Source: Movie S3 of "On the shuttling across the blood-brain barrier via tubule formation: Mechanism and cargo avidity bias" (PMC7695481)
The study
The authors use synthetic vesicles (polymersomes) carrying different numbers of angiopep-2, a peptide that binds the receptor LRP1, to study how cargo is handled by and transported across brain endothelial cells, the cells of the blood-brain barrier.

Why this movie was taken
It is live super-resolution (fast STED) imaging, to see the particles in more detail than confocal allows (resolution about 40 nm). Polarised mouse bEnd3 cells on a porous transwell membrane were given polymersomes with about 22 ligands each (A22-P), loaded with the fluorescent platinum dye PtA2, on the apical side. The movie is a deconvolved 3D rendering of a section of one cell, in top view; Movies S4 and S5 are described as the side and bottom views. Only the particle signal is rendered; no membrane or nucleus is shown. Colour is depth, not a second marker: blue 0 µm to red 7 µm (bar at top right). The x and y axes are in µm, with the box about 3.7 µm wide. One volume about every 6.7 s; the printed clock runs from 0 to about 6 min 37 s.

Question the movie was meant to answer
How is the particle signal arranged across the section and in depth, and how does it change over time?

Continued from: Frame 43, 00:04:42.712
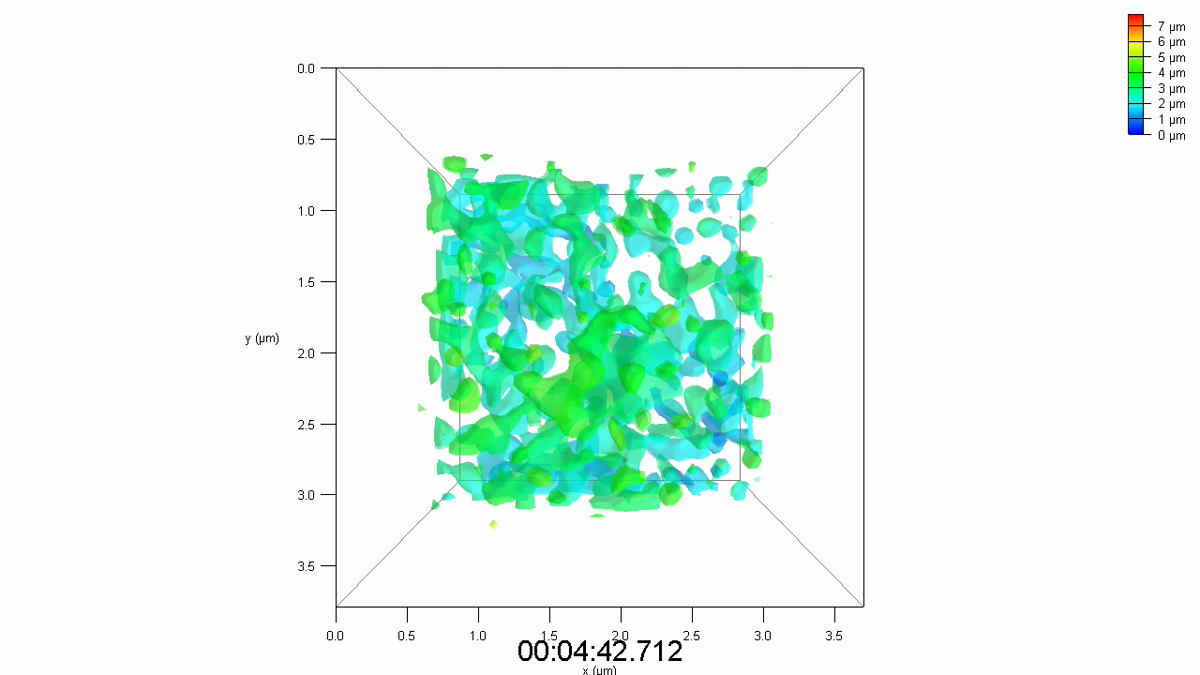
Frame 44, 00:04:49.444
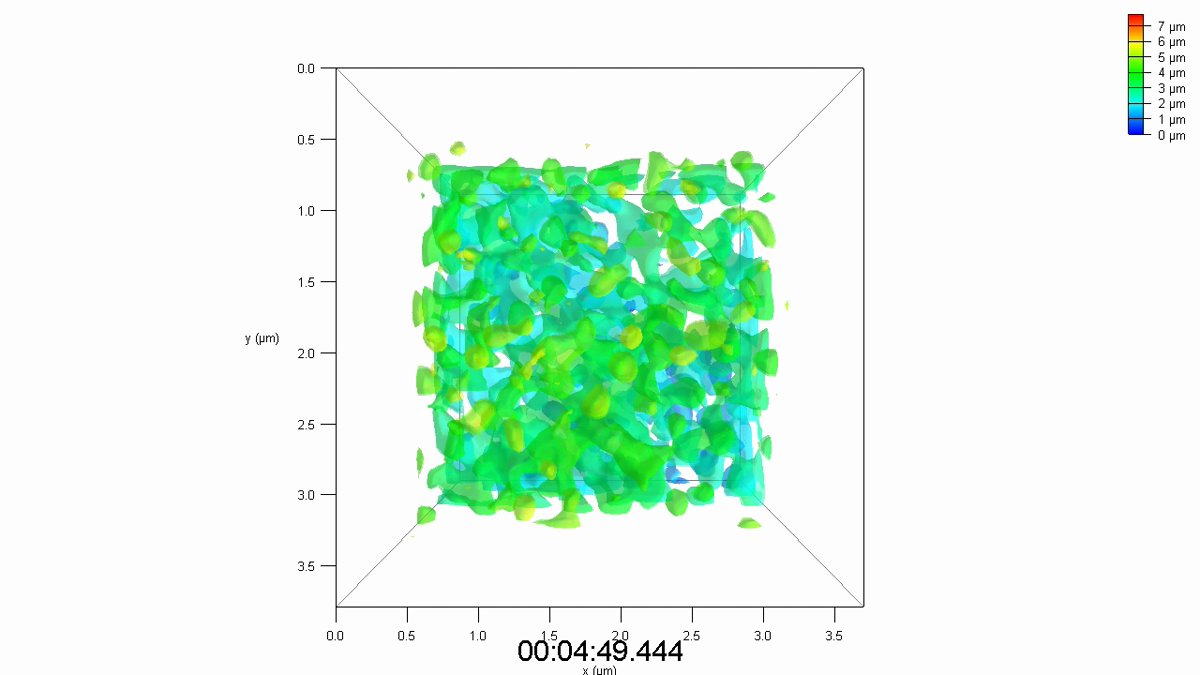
The cell section becomes still more densely filled with polymersome cargo, and the gain now reaches both further up and further down. Dozens of new bodies appear at about 5 µm, above the 2–4 µm cargo that returned first. Meanwhile the companion side and bottom views show dozens more at 0–1 µm, which the top view mostly hides. Growth outward from the middle in both directions within one volume fits neither a fresh apical load moving inward nor upward recycling. Read alone, the deep bodies could look like basal delivery, but their simultaneous arrival with the upper ones makes weak signal or noise crossing the threshold likelier.

The new upper bodies are mostly separate, rounded or short rods. With almost nothing above them, overlap does not explain these shapes, which would fit vesicle-like carriers if the signal is real.

The branched central body at about 4 µm is no longer recognisable. Cargo still occupies its site in broken pieces, and a broad tapering mass now lies nearby. Its apparent length therefore reflects a transient connection or threshold effect, not a stable tubule.

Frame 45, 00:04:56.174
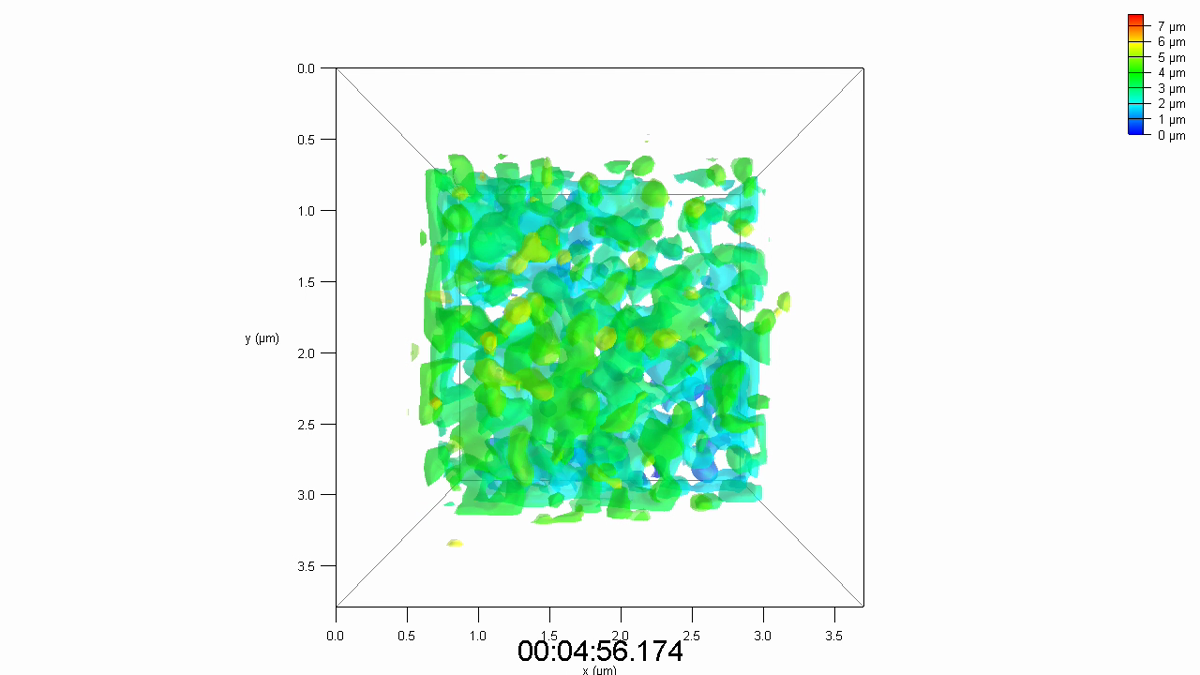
The cell section stays densely filled with polymersome cargo, but the bodies at about 5 µm, which had just appeared, do not settle there. Many are gone, especially along the edges, and few of the rest can be matched across 6.7 s. The deepest bodies, at 0–1 µm, remain as abundant as in the previous volume in the companion bottom view, although their positions and shapes also change. A small downward shift of the cargo or of focus could produce this imbalance, but one interval of unmatched bodies cannot show transport, and fast carriers or signal near threshold remain possible.

The remaining upper bodies are less evenly spread, with several larger, two-lobed ones in one half of the section. These could be carriers touching, fusing or dividing. Near the centre, three rounded bodies line up a few hundred nanometres apart, so separate vesicles could pass for a tubule when blurred together.

The broad tapering mass has lost its shape, again arguing against stable connections. A rounded body at about 1 µm is clear near one corner, but it is one of dozens already at that depth, so basal delivery remains unshown.

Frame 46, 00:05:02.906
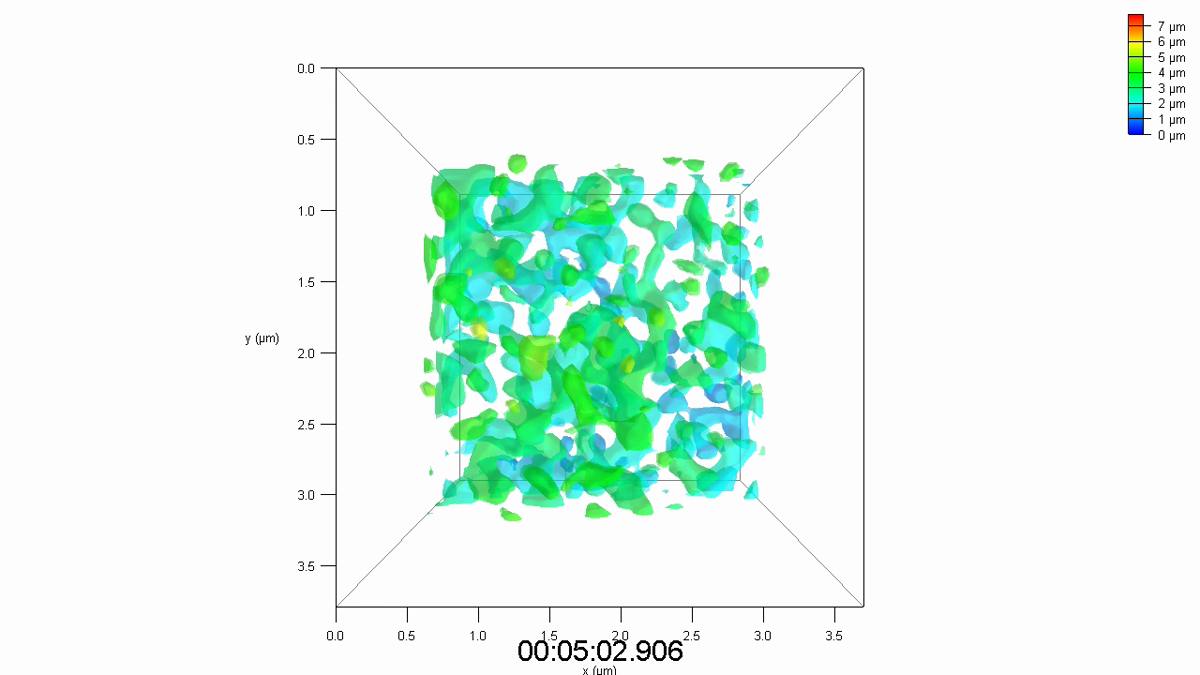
The cell section begins another loss of visible polymersome cargo, and the outermost bodies go first at both extremes. Nearly all those at about 5 µm disappear within one volume, and the companion side and bottom views show the 0–1 µm bodies vanishing with them, while cargo at 2–4 µm thins and gaps open across the section. Inward movement should have enriched the lower levels, and export across the basal face should have spared the upper ones. Weak signal at both extremes dropping back below the rendering threshold therefore remains likelier.

Thinning exposes a beaded strand at about 3 µm, roughly a micrometre long, with a swollen end and a narrow neck running into the central mass. This is what a tubule with cargo-filled swellings would look like, although vesicles in a row could blur into the same shape. No matching strand was recognisable 6.7 s earlier in the crowded signal, so growth cannot be claimed.

The centre again retains a broad, joined mass, supporting local retention there. The rounded body at about 1 µm is no longer recognisable, and basal delivery remains unshown.

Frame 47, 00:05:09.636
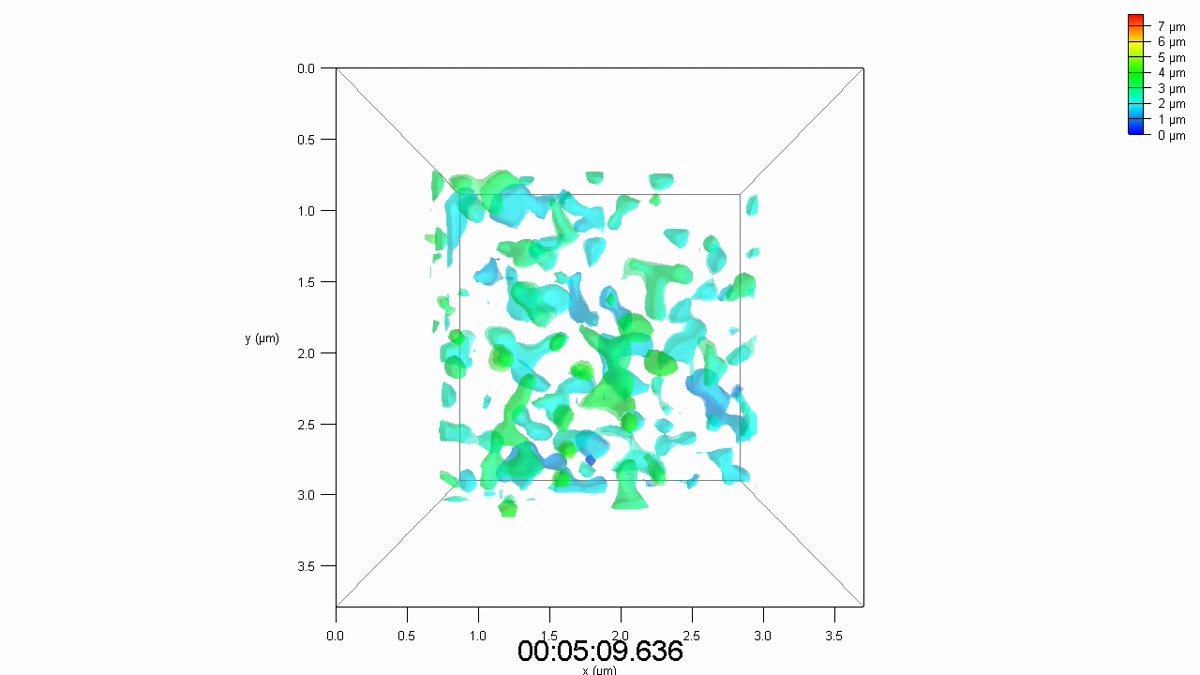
The cell section loses most of its visible polymersome cargo within this one volume. The bodies near 5 µm are gone, and the 2–4 µm cargo has shrunk to scattered pieces. Nothing is gained lower down, so falling detection still explains this better than a shift toward the basal face. A tiny spot now shows at about 0–1 µm, but thinning may simply have uncovered it. The companion side view again separates a lower layer near 2 µm from an upper one at 3–4 µm, so the layering returns once the dense signal clears.

The beaded strand did not last: its swollen end and neck are gone, so I cannot call it a stable tubule. Close to where its lower part lay, a T-shaped body stands clear at about 3 µm, roughly 0.7 µm across with a stem near 0.2 µm wide. A three-way tubule junction would look like this, as would touching vesicles. With little signal overlapping it, stacked depths are a poor explanation.

The centre keeps a branched core about a micrometre long, and 1–2 µm cargo remains near one edge, again supporting local retention.

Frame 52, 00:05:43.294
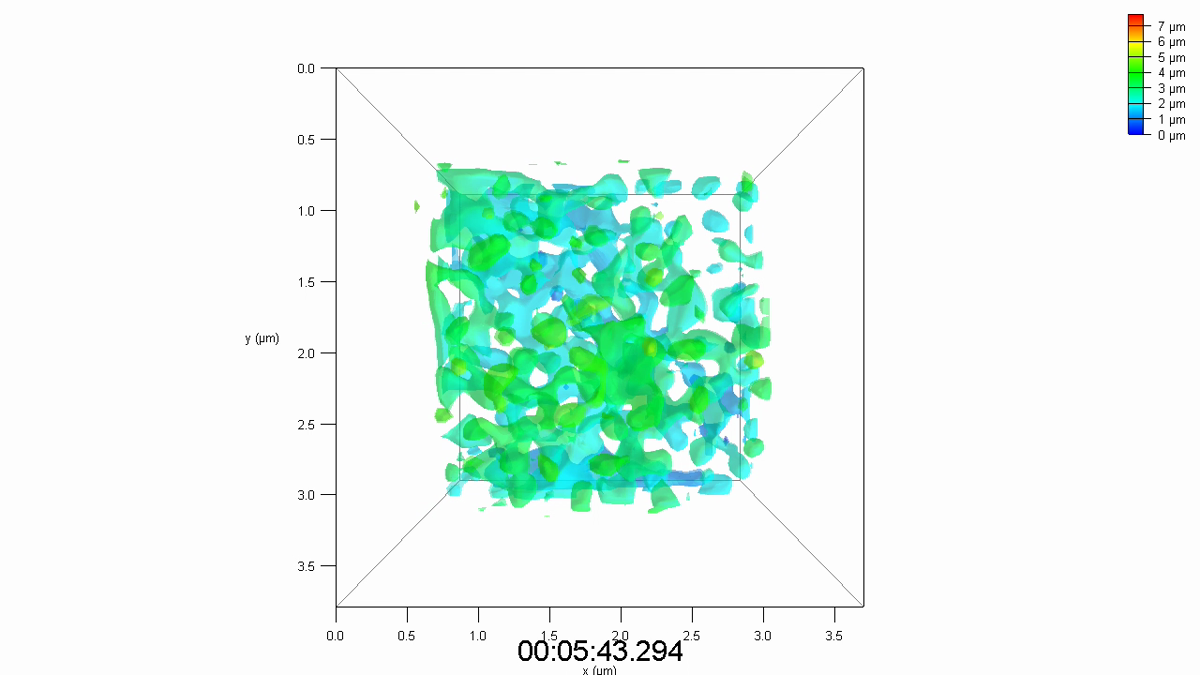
The cell section refills with visible polymersome cargo, but unevenly: it gains until 323 s, thins at 330 s, then recovers and is densely filled by 343 s. The lower layer near 2 µm and the upper one at 3–4 µm come back first. Only at the end do a few bodies return near 5 µm, and in the same volume more appear at 0–1 µm, as the companion bottom view shows. The same outward spread in both directions marked the 289 s peak, and those outlying bodies were the first lost afterward. Repeating with overall signal, it fits weak signal crossing the threshold better than apical uptake, recycling or basal arrival.

The T-shaped body is unrecognisable by 316 s, so it was not a lasting tubule junction. Near the centre, by contrast, a broad mass at 3–4 µm holds its site from 330 to 343 s through both thin and dense states, while its outline changes. That favours a retained cluster of carriers, perhaps endosomal, over a fixed network.

A body at about 0–1 µm near one edge at 323 s is an early example of these deep spots; they track total signal, so basal delivery remains unshown.

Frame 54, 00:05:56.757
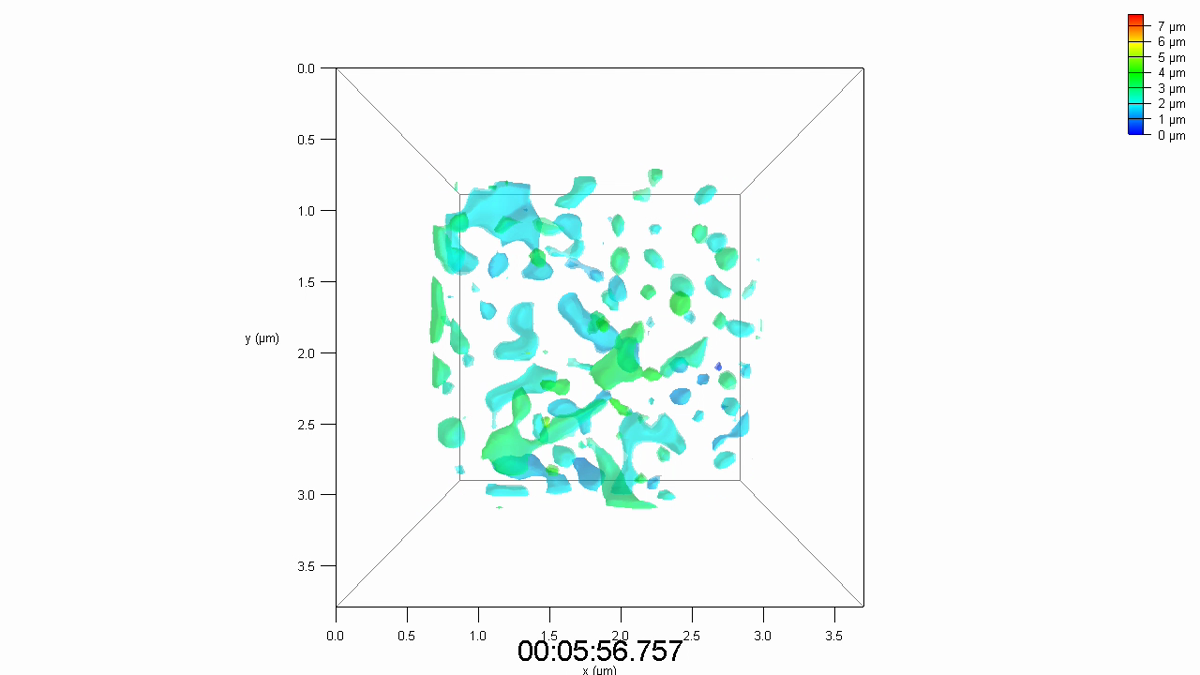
The cell section loses most of its visible polymersome cargo again, slowly at first and then steeply. By 350 s bodies near 5 µm thin and gaps widen; by 357 s mostly 2–4 µm cargo remains. The bodies at 0–1 µm thin in step with the uppermost ones, leaving isolated fragments, so falling detection still fits better than basal export.

The surviving carriers are not alike across the section. One half keeps large, elongated or branched bodies, while the other holds mostly small, separate ones, and it was also the emptier half in the denser volumes. That bias probably reflects uneven carrier distribution, although uneven illumination could contribute.

The centre retains a branched body at 3–4 µm, again supporting local retention. Bodies at 2–3 µm appear to radiate from it, but their different depths mean some only overlap in projection. Nearby, a strand over a micrometre long extends from a swollen mass, and a forked body has a narrow stem. Both resemble tubules, though unresolved vesicles remain possible and neither can be traced back through the crowded signal.

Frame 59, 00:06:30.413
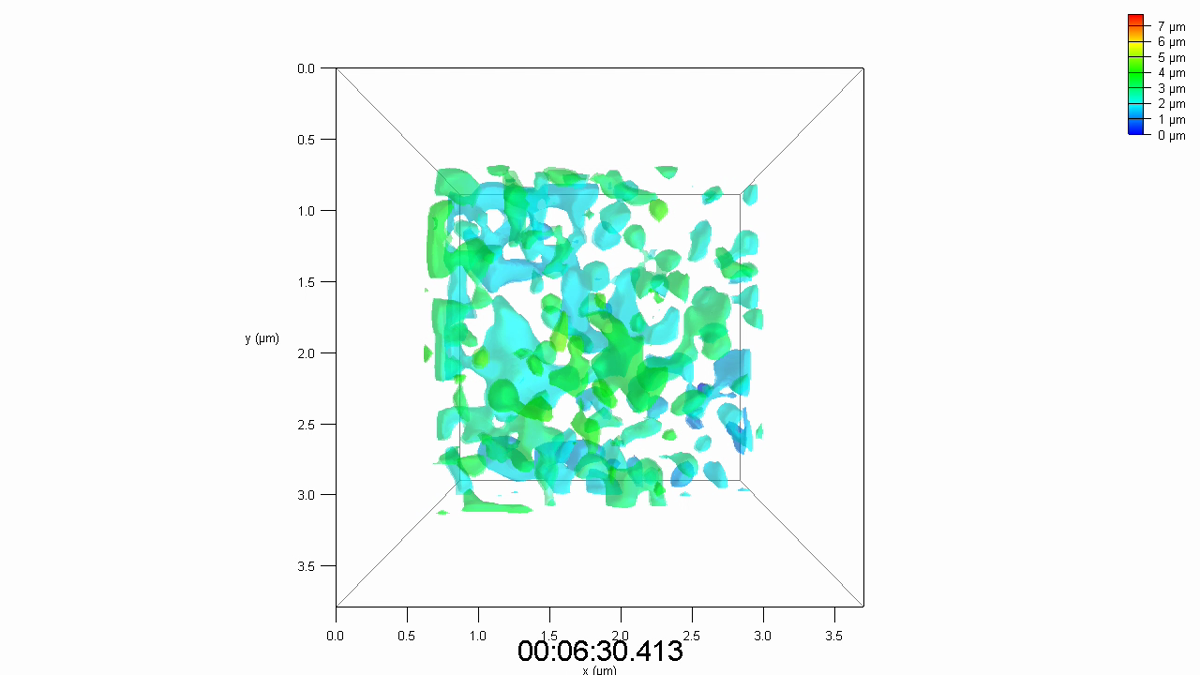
The cell section drops to a few dozen visible polymersome bodies at 363 s, regains some by 377 s, barely gains by 384 s, then fills sharply by 390 s. The lower layer near 2 µm and the upper one at 3–4 µm return together, and only a few bodies rise above them, so changing detection still fits better than new uptake.

The strand and forked body are unrecognisable by 363 s, so neither was a lasting tubule. At the centre, cargo at 3–4 µm passes through separate pieces, a branched body about a micrometre long and a compact mass, while holding roughly the same site. That again suggests retained, perhaps endosomal, carriers whose outlines are unstable. Cargo at 1–2 µm also persists along the low edge.

The emptier half now gains larger bodies, so its deficit was partly a threshold effect, though one corner remains sparse. Cargo at 1–2 µm expands along that side from 384 s, but it rises with the general signal and the deepest level gains only specks. Basal delivery remains unshown.

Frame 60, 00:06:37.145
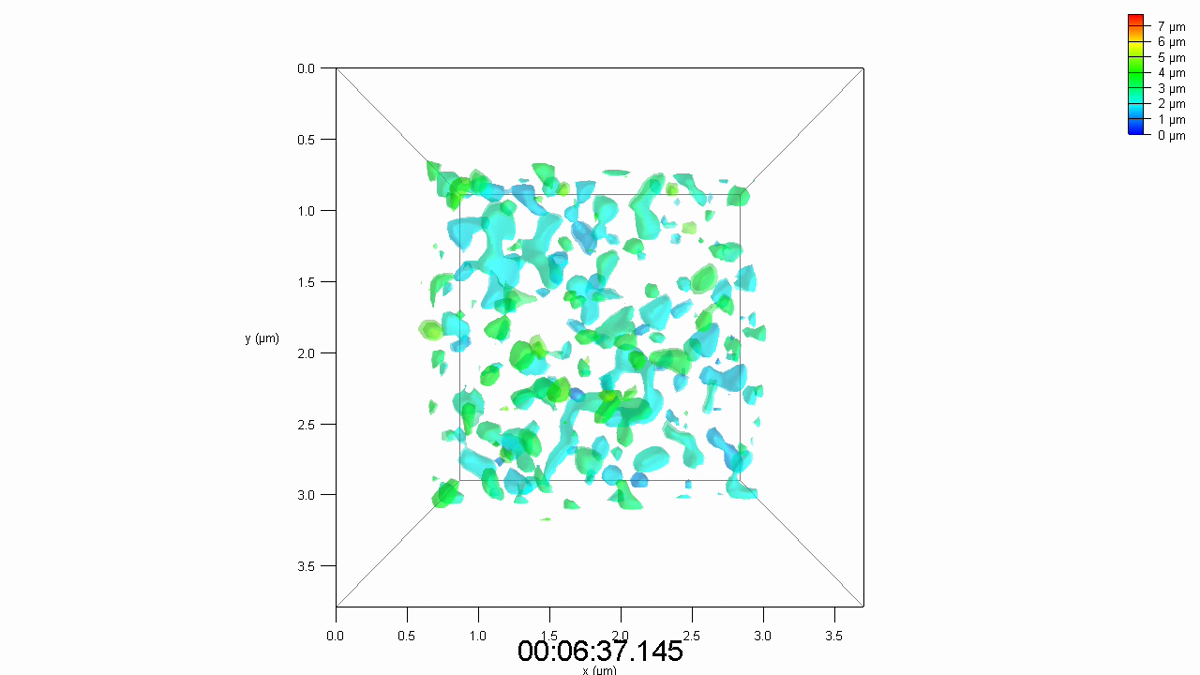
The cell section loses much of its visible polymersome cargo again as the movie ends. The broad 2–4 µm masses give way within 6.7 s to separate bodies, with no gain at the deepest level, so falling detection again fits better than export.

The thinning exposes some of the clearer tubule-like forms. Near the centre, a bent strand at about 2–3 µm, roughly 2 µm long and under 0.2 µm wide in places, forms an open loop. Toward one corner, two limbs joined by a bridge occupy the site of the earlier perforated mass, suggesting a retained core rather than new growth. In other work, syndapin-2 tubules in brain endothelial cells reach about 2 µm (PMC8882007), so the length is plausible. Rows of unresolved vesicles remain possible, and a 4 µm body overlaps part of the loop.

The extra 4–5 µm cargo of the start was mostly the upper fringe of a fuller volume. Between similarly sparse volumes, both layers lie about 0.3–0.4 µm deeper late in the movie than early on. Moving together, they look more like focus drift than cargo passing from the upper layer to the lower. Across the movie, tubule-like and rounded carriers coexist with unstable outlines, but completed basal delivery is never shown.

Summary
Brain endothelial cells seal the blood-brain barrier, so angiopep-2 polymersomes must cross through the cell. They bind LRP1 on the apical face. In other work, strongly multivalent cargo goes to lysosomes, while mid-avidity cargo crosses in syndapin-2 tubules (PMC8882007). Here the section is already loaded at 0:00, so neither binding nor entry is seen. Cargo fills a slab from about 1.5 to 4.5 µm. In sparser volumes the companion side view resolves it into two layers, near 2 and 3.5–4 µm, with little cargo between. Visible cargo falls and returns repeatedly: low near 0:47, 2:21–2:28, 3:35, 4:29 and 6:03, dense near 1:07, 1:48, 4:49 and 5:43. Both layers change together, with neither leading. At the fullest volumes (0:00, 4:49) outlying bodies appear both above 5 µm and below 1 µm, then vanish together. Late recoveries argue against bleaching alone. Fluctuating focus, or brightness near the rendering threshold, probably explains most of this, although carrier traffic may contribute.

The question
Partly answered. In arrangement, the signal forms many bodies, rounded ones among elongated, branched and ring-like ones, in two main depth layers. The T-shaped body at 5:09 (0.7 µm across) and the bent strand at 6:37 (about 2 µm long) fit tubular carriers, but unresolved rows of vesicles could look alike, and no membrane is labelled. In time, the amount swings repeatedly. Fine outlines resemble each other no more 6.7 s apart than minutes apart, whereas the coarse pattern stays: a central concentration, a low edge band and one emptier half. Individual carriers therefore cannot be followed. Both layers drift about 0.3–0.4 µm deeper, probably with focus. Apical-to-basal transfer should deplete one layer as the other fills; that is not seen, so basal delivery is not shown.

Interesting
1. Two cargo layers about 1.5 µm apart recur in sparse volumes (0:13, 2:08, 5:09, seen from the side). They might mark the apical and basal faces, or cargo above and below an organelle. High confidence in the layers, low in identity. Test: label plasma membrane and nucleus in the same STED volume.

2. Cargo recurs near the centre at 3–4 µm (1:07, 4:42, 5:09) and at 1–2 µm along one edge through several troughs, despite changing outlines. These could be a retained endosomal cluster and a docking site, though deconvolution is weaker at boundaries. Moderate confidence in recurrence, low in identity. Test: recentre the volume, image with EEA1, Rab11 and LAMP1 markers and a constant fluorescent reference, and measure polymersomes in the basal chamber.

3. Tubule-like shapes are short-lived: the T-shaped body at 5:09 is unrecognisable by 5:16. Carriers might remodel within seconds, or thin bridges may cross the threshold. Moderate confidence in the shapes, low in remodelling. Test: label membrane and syndapin-2, scan a smaller volume faster, compare fixed cells by electron tomography, and deplete syndapin-2.

